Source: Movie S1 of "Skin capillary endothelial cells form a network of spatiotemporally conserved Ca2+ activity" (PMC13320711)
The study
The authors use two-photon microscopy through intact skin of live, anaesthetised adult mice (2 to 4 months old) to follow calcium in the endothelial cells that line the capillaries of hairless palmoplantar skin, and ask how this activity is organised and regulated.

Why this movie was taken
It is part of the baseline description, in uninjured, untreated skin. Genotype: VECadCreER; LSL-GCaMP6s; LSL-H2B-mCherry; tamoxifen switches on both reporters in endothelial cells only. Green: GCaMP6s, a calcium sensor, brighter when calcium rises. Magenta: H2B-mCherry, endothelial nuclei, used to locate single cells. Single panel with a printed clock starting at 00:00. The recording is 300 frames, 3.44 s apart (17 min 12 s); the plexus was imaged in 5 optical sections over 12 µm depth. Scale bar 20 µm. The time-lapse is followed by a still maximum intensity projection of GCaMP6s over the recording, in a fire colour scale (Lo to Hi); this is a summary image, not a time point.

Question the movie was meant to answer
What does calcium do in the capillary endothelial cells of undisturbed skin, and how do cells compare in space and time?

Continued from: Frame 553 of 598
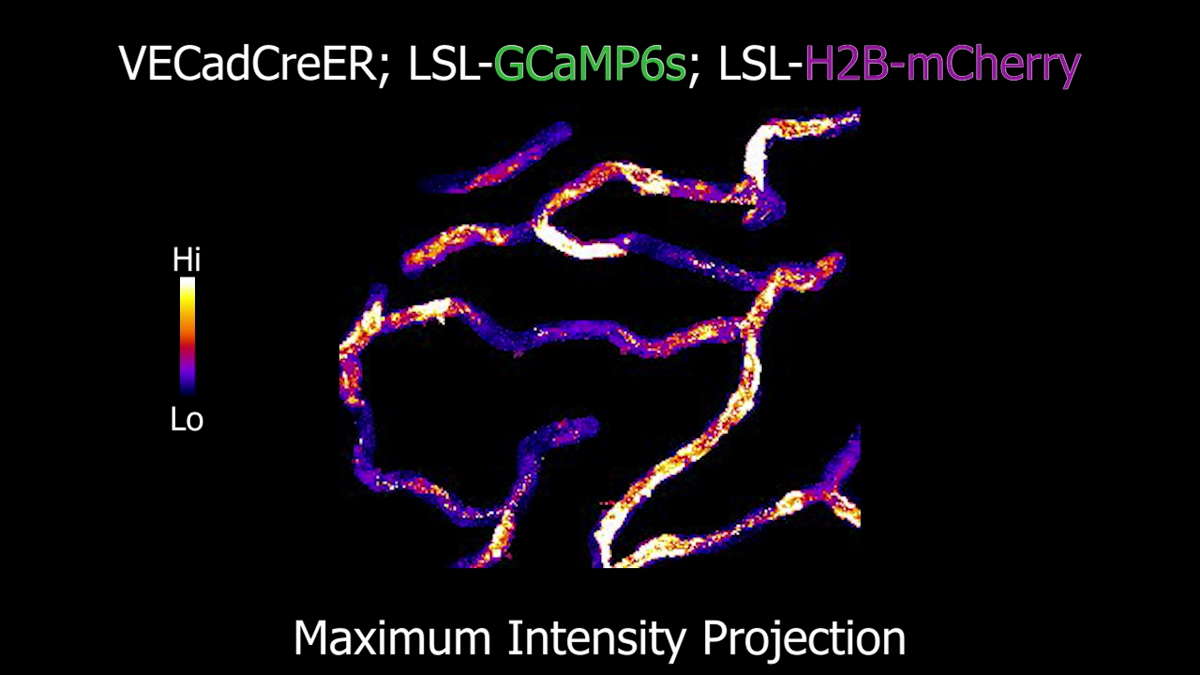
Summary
Capillary endothelial cells of undisturbed skin raise and clear cytosolic calcium spontaneously, mostly one cell or short stretch at a time. At 00:00 a few cells already stood out, and GCaMP6s then rose and fell around stationary H2B-mCherry nuclei. The paired-nucleus stretch on the upper loop peaked by 03:53, recovered by 04:48, pulsed every 20 to 25 s from 05:50 to 06:59 and kept refiring. The upper-right bend cell fired strongly only twice, peaking around 05:06 to 05:16 and at 10:53. The descending capillary was active in shifting segments through the recording. Two left-vessel cells each fired strongly once, around 14:47 and 15:28, while the corner and lower-left junction cells fired many times and the central middle capillary stayed low. I saw no plexus-wide wave, and less activity in the last four minutes than in the first five. In endothelium generally, IP3-driven store release or channel entry raises calcium and pumps clear it; either probably acts here, but the movie cannot identify the source. The closing maximum projection shows peak signal, not timing.

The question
The movie answers this partly. It shows clearly that calcium is active at baseline and differs between cells in space and time: some fire repeatedly, some rarely, some not detectably, and neighbours often fire out of step. Roughly half the visible vessel length had at least one clear rise, a figure that depends on the threshold. Frames 71 to 473 carry this evidence; frames 103 to 147 show rises ending at apparent borders, and frame 427 shows adjoining cells alternating. The projection, best read from frame 551, shows uneven peaks but not frequency or synchrony. Limited local spread remains possible: one rise travelled about 20 µm along the upper loop by 02:38. One field over 17 minutes, without cell outlines, cannot give the proportion of active cells, say how stable their patterns are, or explain how they are regulated. Another movie of the study (Movie S2) revisits a region after a day, and several of the same stretches, though not all, are high again.

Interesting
1. Strong rises repeatedly stopped at the same places, at the far end of the upper loop's lower limb and below the upper-right bend. Poor passage of calcium or IP3, or unresponsive neighbours, could explain this. Simple lack of coupling is less likely: in the study's Movie S4, vessels of Cx43 conditional knockout mice hold calcium high for most of the recording, unlike the control beside them, so Cx43 normally seems to restrain calcium, perhaps by sharing it or membrane voltage between cells. I am confident of the steps, not the cause. Uncaging IP3 in one cell while imaging the next, with and without Cx43, would test it.

2. Active and quiet cells seem grouped: the descending capillary kept firing, while 60 to 70 µm of the middle capillary stayed low. In intact arteries, endothelial cells of similar agonist sensitivity cluster, linked to differences in receptor expression [PMC4836367]; local flow, ligand supply or vessel identity could also matter, but chance or weak sensor expression could too. Confidence is low. Measuring red-cell velocity alongside calcium in many plexuses, and testing sensor response with an agonist, would help.

3. The same cell can pulse or hold calcium: the upper-loop stretch pulsed every 20 to 25 s after an earlier rise of over a minute, and the lower-right cell, which often pulsed, stayed raised for about a minute from 11:52. Different balances of entry and release may underlie this. I am fairly sure of the timing, unsure of mechanism. Faster single-cell traces with blockers of entry or IP3 receptors would test it.

